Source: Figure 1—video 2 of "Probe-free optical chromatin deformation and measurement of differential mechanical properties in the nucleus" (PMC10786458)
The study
The authors scan an infrared laser (1455 nm) along a line beside the nucleus of a living cultured cell to make a steep local temperature gradient, film the chromatin, and use image analysis to study the material properties of the nuclear interior.

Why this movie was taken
By its caption and file number it is the control, a nucleus filmed without laser stimulation, to compare with a stimulated nucleus in Figure 1—video 1; nothing printed in the two frames seen confirms this. The cell is an NIH-3T3 mouse fibroblast transfected with GFP-H2b, a fluorescent histone that marks chromatin (shown in grey; brighter means more chromatin). The paper says that large organelles that exclude chromatin, such as the nucleolus, appear as dark pockets. Single panel, spinning disk confocal, 60x objective, chamber held at 36 °C. Recorded at 4 frames per second and shown at 4x real time; the methods give about 1 min of imaging per cell. Many file frames are duplicates. No clock or scale bar is visible.

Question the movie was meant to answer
What, if anything, changes in the position or pattern of chromatin, and in the nucleus as a whole, over this time without a temperature stimulus?

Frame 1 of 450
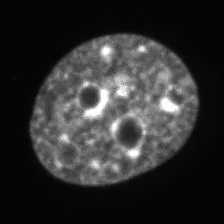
This is the interphase nucleus of a living mouse fibroblast, with GFP-H2b built into its nucleosomes so that signal follows local chromatin density. The DNA is decondensed and enclosed by a smooth, oval boundary, with no mitotic chromosomes. Mouse cells are known to cluster the satellite repeats flanking their centromeres into compact heterochromatin, the chromocenters, which are probably the brightest foci here. Between them, less dense chromatin forms a mottled mesh.

Two rounded pockets nearly empty of histone are most likely nucleoli, where ribosomes are assembled in a protein- and RNA-rich condensate. Dense chromatin wraps one as a thick crescent and caps the other in patches, as expected for perinucleolar heterochromatin. A third, weaker pocket with a thin chromatin rim may be a nucleolus lying partly outside the focal plane.

In other work, chromatin jiggles through thermal and ATP-driven forces, while its polymer connections and its tethers to the lamina and nucleoli restrain it; the cytoskeleton can also shift or turn the whole nucleus. This presumed control should show how much of that motion occurs without a temperature gradient, the baseline for judging laser-induced displacement. One frame gives only the starting arrangement: an intact, apparently unstressed nucleus whose landmarks can be tracked.

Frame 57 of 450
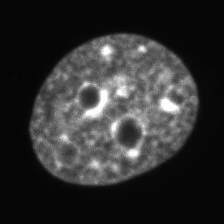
The nucleus holds its large-scale architecture over this interval, probably about 7 s of real time if the stated frame rate and playback speed apply. The nuclear boundary, the two clear nucleoli and the presumed chromocenters keep their shapes and mutual spacing. The dense crescent stays against its nucleolus, so there is no sign of sustained drift, rotation or deformation.

Only the finer chromatin mesh between these landmarks looks different: small dense and sparse patches change contrast without a common direction. Some of this is probably constrained jiggling of the chromatin fibre, with segments also moving in and out of the focal plane, but noise and compression could produce similar flicker. The contrast with the steady landmarks fits a connected chromatin network whose compact domains and nucleolar attachments barely move on this timescale. Stillness alone cannot separate an elastic solid from a very viscous fluid; that needs an applied force, which this presumed control lacks.

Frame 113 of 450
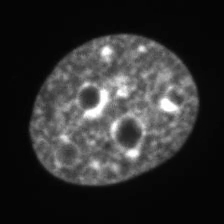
The nucleus continues to hold its architecture, now to about 14 s of real time. The nucleoli and the presumed chromocenters keep their places and spacing, the perinucleolar crescent stays attached, and the nuclear outline neither swells nor shrinks. None of the dense foci merge, split or disperse.

The mesh is also more persistent than a comparison of two frames suggested. Between the crescent and its neighbouring chromatin cluster, the sparse gap remains, and the cluster keeps its compact focus and looser cap, while only their fine edges and contrast fluctuate. Chromatin segments are therefore probably wobbling around fairly fixed positions, held by their own polymer connections and neighbours, although noise and slight focus changes could account for some of the flicker. In other work, a bleached patch of H2B-GFP in HeLa nuclei had recovered only about 37% of its signal after 90 minutes [PMC3049323], so histone exchange is an unlikely cause. The unstimulated baseline so far is local fluctuation without visible collective flow.

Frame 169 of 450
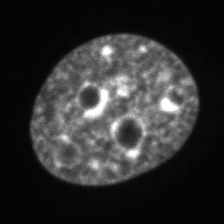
The nucleus begins a slight collective turn over this interval, now to roughly 21 s of real time. The two peripheral chromocenters beyond the crescent-bearing nucleolus creep along the nuclear edge in the same direction, by roughly a tenth of a chromocenter's width relative to the chromatin around and beyond the second nucleolus, which barely moves. The nucleoli and crescent otherwise keep their arrangement, and the loose chromatin between them changes contrast around a recognisable pattern. Such an uneven shift fits a small rotation or shear of the nucleus, perhaps from cytoskeletal forces on its envelope, better than stage drift, which would move everything equally. It is close to the smallest motion that can be resolved here.

The other modest change is in the large dense block nearest the nuclear edge, on the far side from the crescent. Its face toward a small, histone-poor pocket starts to become slightly more concave, while the block as a whole stays put. The pocket is possibly a small nucleolus or a chromatin-poor interchromatin space. Heterochromatin at its margin may have shifted slightly, but a small tilt or focus change would bring a different section of the same interface into view, so this is not evidence of remodelling.

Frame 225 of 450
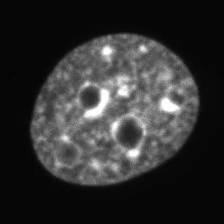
The nucleus stays in its unstimulated state, now to roughly 28 s of real time. Its nucleoli, crescent and chromocenters keep their attachments, and the slight turn of the last interval almost pauses. Most landmarks instead share one small shift, far smaller than a chromocenter, which suggests the nucleus or the stage drifting rather than chromatin flowing inside it.

The clearest local change is in the cluster beside the crescent. Its compact focus becomes more angular, the small spur on the side away from the crescent stands out a little more, and a faint chromatin strand shows between the cluster and the nuclear edge. These features waver over the interval, so they probably reflect fibres wobbling in place and crossing the focal plane, not new compaction.

The face of the dense block beside its histone-poor pocket becomes somewhat more concave, mostly early in the interval. The block does not otherwise change, so a small fluctuation of this interface or a slight focus shift remains more likely than remodelling of the heterochromatin.

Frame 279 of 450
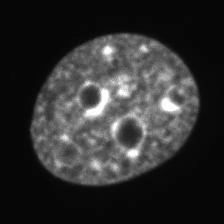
The nucleus turns and shears slightly as a whole, now to roughly 35 s of real time. The peripheral chromocenters beyond the crescent move along the edge again, by nearly a tenth of a chromocenter's width, and the crescent and its nucleolus move about half as far, while the chromatin around the second nucleolus stays almost still. Motion that falls off across the nucleus in this way suggests slow rotation with some distortion, perhaps driven by the cytoskeleton through the envelope, and not flow within the chromatin. The nucleus neither swells nor shrinks.

The cluster beside the crescent continues to waver. Its compact focus loses the angular top it had and becomes flatter, with a less distinct boundary toward the looser cap, while its spur persists. The faint strand running toward the nuclear edge fades into the surrounding mesh, and the histone-poor gap beneath the nearby peripheral chromocenter grows clearer. With neighbouring patches gaining and losing contrast in different directions, this probably reflects tethered fibres moving in place and through the focal plane, rather than decompaction.

The earlier sharpening of this focus therefore did not persist, supporting reversible fluctuation over progressive condensation. The dense block's face stays concave.

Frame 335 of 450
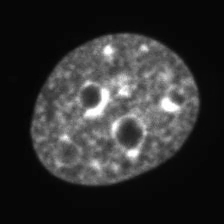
The nucleus continues its slow, uneven displacement, now to roughly 42 s of real time. The peripheral chromocenters beyond the crescent advance a little further along the edge, while the crescent, the nucleoli and the dense block hardly move. The spacing across the nucleus therefore changes slightly, but no domain merges, splits or disperses, and the nucleus does not swell. A gradual turn with slight shear remains the simplest explanation, with the chromatin carried along as a connected body.

The cluster beside the crescent provides the local detail: its compact focus, flat-topped at the last note, is again tapered and roughly triangular, while its spur and looser cap stand out slightly less. The focus keeps its place relative to the chromatin around it, and the tapered outline lasts over several successive frames, so single-frame noise is not the whole cause. This return to a more angular form strengthens the case for reversible fluctuation, probably tethered chromatin moving around a preferred position, although a slight focus shift could explain part of it. The dense block's concave face is essentially unchanged.

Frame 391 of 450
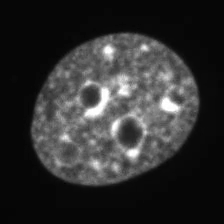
The nucleus slows its turn, now to roughly 49 s of real time: the peripheral chromocenters keep the offset they have gained relative to the chromatin around the second nucleolus. Most other landmarks share a further small shift toward the edge where those chromocenters lie, while the dense block stays put. The outline, nucleoli, crescent and main chromocenters keep their shapes.

The cluster beside the crescent again shows the clearest local change. Its compact focus loses the tapered form of the last note and becomes blockier, and denser chromatin links it to the looser cap. The link varies in width and contrast but strengthens over the interval while the base of the focus stays in place. This is probably tethered fibres moving in place and through the focal plane, though a real gathering of chromatin between the two parts cannot be excluded. It also means the triangular outline was one passing form, not clearly a preferred one.

The rim of the weaker, nucleolus-like pocket fades by roughly a tenth in contrast, as a slight refocus or tilt would produce in a structure only partly in focus, so its fainter look is not evidence of disassembly.

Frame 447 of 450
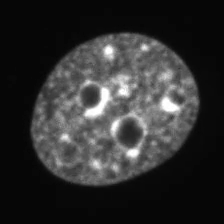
The nucleus ends with its chromatin organised as it began but slightly displaced, now at roughly 56 s of real time. In this last interval the peripheral chromocenters beyond the crescent gain only a little more ground, and the outline neither swells nor shrinks.

In the cluster beside the crescent, the link between the compact focus and the looser cap persists throughout this interval, varying in width, while the focus becomes more mottled at the end. Because both parts stay in place, this still looks like tethered fibres moving in place and through focus rather than fusion, but the link has now lasted well beyond a passing flicker. The dense block keeps its concave face.

Over about a minute without evident stimulation, the baseline is therefore local change in the chromatin plus a slow turn of about one degree, with slight distortion. This carries the crescent-side chromocenters about a quarter to two fifths of their own width. A displacement in a heated nucleus must be larger, faster or tied to the heating period to stand out against it. Motion below optical resolution, and slower rearrangement over minutes to hours, remain untested here.

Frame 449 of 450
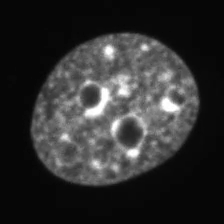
The nucleus shows no further displacement. Only about a quarter of a second of real time has passed, and its outline, nucleoli, crescent and chromocenters hold their shapes and spacing.

In the cluster beside the crescent, the compact focus loses its mottled texture and looks smooth and blocky again, still linked to the looser cap. The patch beside it becomes less distinct. This happens in a single step, as fine contrast also shifts across the surrounding mesh. The mottling in the last note was therefore probably mostly noise or compression, and should not be read as chromatin reorganising within the focus. Tethered fibres jiggling in place may contribute, but a change this brief cannot separate the two.

Without evident heating, the chromatin has kept its arrangement for about a minute, with local contrast changes and a slow, slight turn of the whole nucleus, but no abrupt displacement.

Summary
GFP-H2b shows this interphase nucleus as a connected chromatin network whose compact domains, probably chromocenters, sit among looser chromatin, some against nucleoli. Polymer connections and tethers to the lamina and nucleoli are known from other work to restrain chromatin; this film does not test them.

Over about 56 s, its landmarks persist: none split or disperse, and the crescent stays on its nucleolus. Once drift is removed, the fine mesh still resembles itself closely after 55 s (correlation about 0.87), and its differences build up gradually rather than appearing only as frame-to-frame flicker. Two local changes last. From about 35 s, denser chromatin links the compact focus beside the crescent to its looser cap. The dense block's face, straightest at about 7–18 s, becomes more concave from about 20 s and stays so, with small fluctuations.

The nucleus as a whole is not still. The chromatin turns by about one degree with slight shear, mainly in two steps, at about 14–21 s and 28–42 s. The two peripheral chromocenters beyond the crescent move together by about a quarter to two fifths of their own width, or about 1.5% of the nuclear length, while landmarks around the second nucleolus move much less. The outline keeps its area, but its long axis tilts by a degree or so in the opposite sense, so this is not purely a rigid rotation.

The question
The movie answers this for one nucleus in one plane. Without a stimulus, chromatin keeps its arrangement (frames 1, 113, 279, 391, 449), its mesh changes slowly in place, and the nucleus neither swells nor collapses. Slow, uneven displacement appears between frames 113 and 169, resumes from frame 225 to about 335, and remains at 449. It does not converge on or spread from any visible point.

The stimulated nucleus of Figure 1—video 1 shows that larger motion would have been seen. Within its roughly ten seconds of heating, its chromocenters jump away from the heated side by up to about 8% of the nuclear length, and they mostly return afterwards. The unstimulated displacement is several times smaller, slower, and has no sudden onset or return.

One cell and one plane cannot fully separate chromatin motion from defocus or tilt, and absent stimulation is inferred from the caption.

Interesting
1. The crescent-side chromocenters move farther than the landmarks around the second nucleolus. The cytoskeleton may be turning or shearing the nucleus slightly through its envelope. I am confident of the displacement, but unsure of its cause. Tracking landmarks in three dimensions beside fixed beads, with and without actin or microtubule inhibitors, would test this.

2. The compact focus beside the crescent gains a chromatin link to its looser cap that strengthens until the end. Chromatin may be gathering between them, or a slight tilt may bring an existing link into focus; the rim of the weaker nucleolus-like pocket fades over the same period, which favours a tilt. I am confident that the signal rises, not that chromatin moves in. Fast z-stacks, compared with fixed cells for noise, would distinguish these.

3. Two neighbouring nucleoli carry different heterochromatin: one a thick crescent, the other a thin rim with separate patches. The difference is clear in this plane and stable for a minute, though sectioning may exaggerate it. It could reflect which chromosomes, or how many silent ribosomal gene repeats, attach to each. Three-dimensional imaging with DNA FISH for satellite and ribosomal repeats would test that.

